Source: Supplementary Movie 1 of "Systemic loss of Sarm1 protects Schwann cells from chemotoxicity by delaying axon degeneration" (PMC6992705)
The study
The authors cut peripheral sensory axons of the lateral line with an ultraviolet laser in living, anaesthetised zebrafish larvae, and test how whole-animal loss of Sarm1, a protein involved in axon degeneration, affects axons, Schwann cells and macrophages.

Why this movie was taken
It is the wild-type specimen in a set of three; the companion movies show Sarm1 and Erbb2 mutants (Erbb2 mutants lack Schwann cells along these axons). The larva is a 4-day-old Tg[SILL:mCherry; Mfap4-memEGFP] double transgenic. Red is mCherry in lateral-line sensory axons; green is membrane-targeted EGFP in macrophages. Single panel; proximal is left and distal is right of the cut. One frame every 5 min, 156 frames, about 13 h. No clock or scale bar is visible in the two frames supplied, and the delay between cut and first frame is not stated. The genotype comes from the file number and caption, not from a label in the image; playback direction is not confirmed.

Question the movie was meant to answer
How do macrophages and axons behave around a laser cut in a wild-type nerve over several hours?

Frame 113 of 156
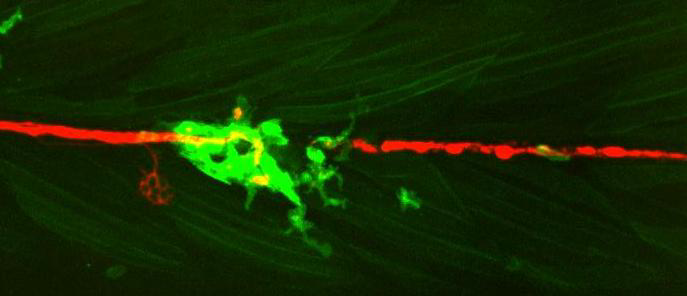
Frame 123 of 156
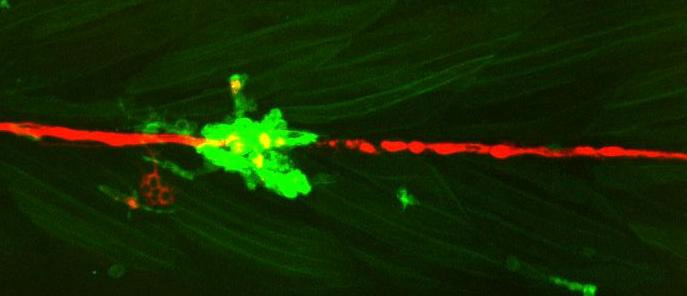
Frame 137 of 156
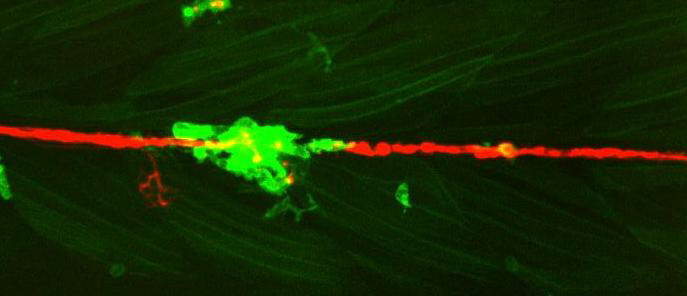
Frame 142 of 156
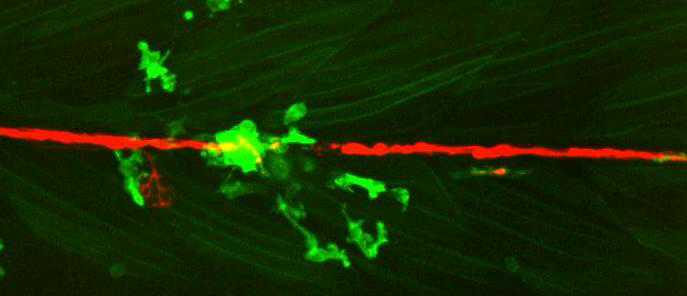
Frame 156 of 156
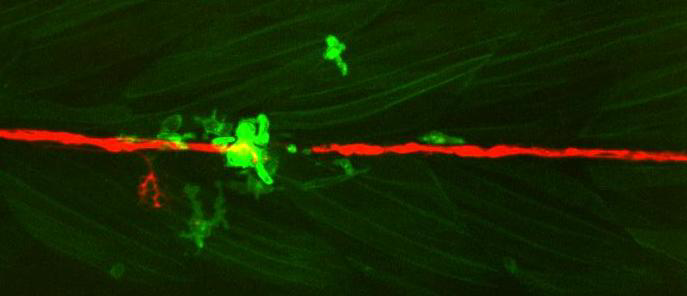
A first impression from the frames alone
Round EGFP-positive droplets appear dorsally before a macrophage there carries a two-channel body to the wound. At about 25 min (frame 151) branched macrophages lie at the dorsal edge. At about 45 min (frame 147) several smooth, separate EGFP-positive balls lie there, and a few remain at 70 to 90 min (frames 142 to 138). By about 95 to 115 min (frames 137 to 133) a macrophage at this site holds bodies bright in both channels, and it then joins the cluster by about 215 min. No labelled axon is visible where the droplets arise. Macrophages may be dying or shedding membrane there and be eaten by a neighbour, so two-channel cargo in this movie need not be axon debris. That matters for any count of axon uptake based on mCherry in macrophages.

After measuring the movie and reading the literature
Macrophage fragments eaten by another, red-loaded macrophage
Once, in one fish larva after a nerve cut, a macrophage away from the nerve seemed to break into round green balls; another macrophage, which already showed red material at the edge of view, took up one ball and carried a red-and-green lump to the wound.

No death marker, colour-unmixing control or wider field exists, and the event was seen once in one larva. Cell death and the nature of the red material are therefore untested.

The movie file plays backwards. In file order the nerve gap opens and a broken distal nerve becomes intact, whereas the companion movies begin with a gap and the paper's Fig. 1f shows gap first, fragments later. Read in real time, the first reader's sequence is there.

About 20-35 min into the recording, branched macrophages reach into the dorsal edge of the field. Within one 5 min step they brighten and are replaced by about five smooth green balls with small specks. Drift and focus are steady. Most balls soon merge into a macrophage process. One stays isolated for 40 min, holding its place, size and green content, unlike a living macrophage, and is lost when a macrophage reaches it. The simplest reading is a macrophage that broke up, perhaps by dying, with pieces taken up by neighbours. Shedding from a living cell remains possible: the Sarm1 movie has one small bead left behind. Against a simple collapse, the green signal of the lobe is not conserved when it becomes a ball.

The link from balls to red cargo is weaker than the first reader proposed. The balls contain no measurable mCherry, and red material is at the dorsal edge 15 min before anything touches the surviving ball. The macrophage then carries a two-channel body about 100 pixels to the wound cluster by 210-220 min. However, its full red load before contact could not be measured: it was cut off by the image edge, and visible red rose just at contact. A faint red speck at the edge during the collapse also leaves an unseen remnant possible.

What the cargo is cannot be settled. It is usually greener than its carrier, but so are 3 of 9 other red bodies I measured. Axon debris taken up earlier and autofluorescent material both remain open.

The practical point is small. The paper states that macrophages engulfed debris locally, and plots engulfment size without images. Here 1 of 6 tracked off-nerve bodies entered from outside the field. That cannot alter the paper's comparisons.

Macrophages eating macrophages is established. The nearest case I opened is zebrafish microglia of the same age, whose static GFP debris is eaten by sisters; granuloma macrophages and cultured cells are others. Only the setting is new in my limited search, and 0 of 2 companion movies repeat the multi-ball event.

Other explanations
1. Balls are membrane pieces shed by a living macrophage (retraction beads, migrasome-like): about 30%. For: 1 lone static bead in movie 2 as a cell departs. Against: about 5 large balls replace branched cells in one frame.

2. Balls are cross-sections of intact cells at the stack edge: about 5%. Against: place, size and flux steady for 40 min, then uptake.

3. The two-channel cargo came from the collapsed cell: visible balls about 10%, unseen remnants beyond the edge about 15%. For: faint red spot at the collapse (f148-145), and in-view red rises at contact. Against: no red in the balls, red at the edge before contact.

4. The cargo is axon debris taken up at the cut before the movie, or from a labelled nerve out of view: about 40%. For: mCherry is axonal. Neutral: 3 of 9 other red bodies are also greener than their carrier, so the green excess does not exclude this.

5. The cargo is autofluorescent (pigment cell or burned tissue): about 30%. For: strong signal in both channels; larger two-channel bodies (206-258 px) occur in the main movie and the Sarm1 movie. Against: no control for it.

6. File order is real time: under 3%.

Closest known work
Nearest: PMC11524473 (opened, passages). Zebrafish microglia die at 4-5 dpf and other microglia eat the debris; pu1:GFP movies show 'stationary and isolated GFP+ debris that rapidly disappeared when intact GFP+ microglia approached'. Same: age, static fluorescent remnant, uptake by a sister phagocyte. Differs: brain, no injury, many animals.
PMC4509513 (opened, passages): recruited macrophages phagocytose apoptotic infected macrophages in zebrafish granulomas. Differs: infection.
PMC6571464 (opened, passages): cultured mouse macrophages inherit beads from dead macrophages they eat. Differs: in vitro; inheritance is not shown here.
PMC3780720, PMC7820375 (abstract openings only): zebrafish axon degeneration and lateral-line macrophages; openings do not describe this.
LEFT AS NEW: only the setting (trunk, hours after a sterile nerve cut) and the arrival of a visibly loaded macrophage, 1 event.

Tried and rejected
Drift, focus, repeated frames: clean. Green bleed-through as the source of red: rejected, equally bright green pixels have R p95 of 56 or less, cargo reaches 255. Whether uptake adds red: flat over frames 137-135, but inconclusive overall, because the load before contact is cut off by the edge and in-view red rises at contact. Cargo greenness as a sign of non-axonal origin: dropped, since 3 of 9 other bodies are also greener than their carrier. Other dorsal red bodies (R>120, at least 6 px) outside frames 122-141 in main, and in movie 2: none. Edge-entry count: 1 of 6 bodies in main; 0 in movie 2 with a poor mask. Ball detector in movies 2 and 3: three short candidates, two are parts of live branched cells, one is a lone bead. Fate of the body inside the saturated cluster after frame 112, and identity with the larger body leaving at frames 26-1: not traceable.

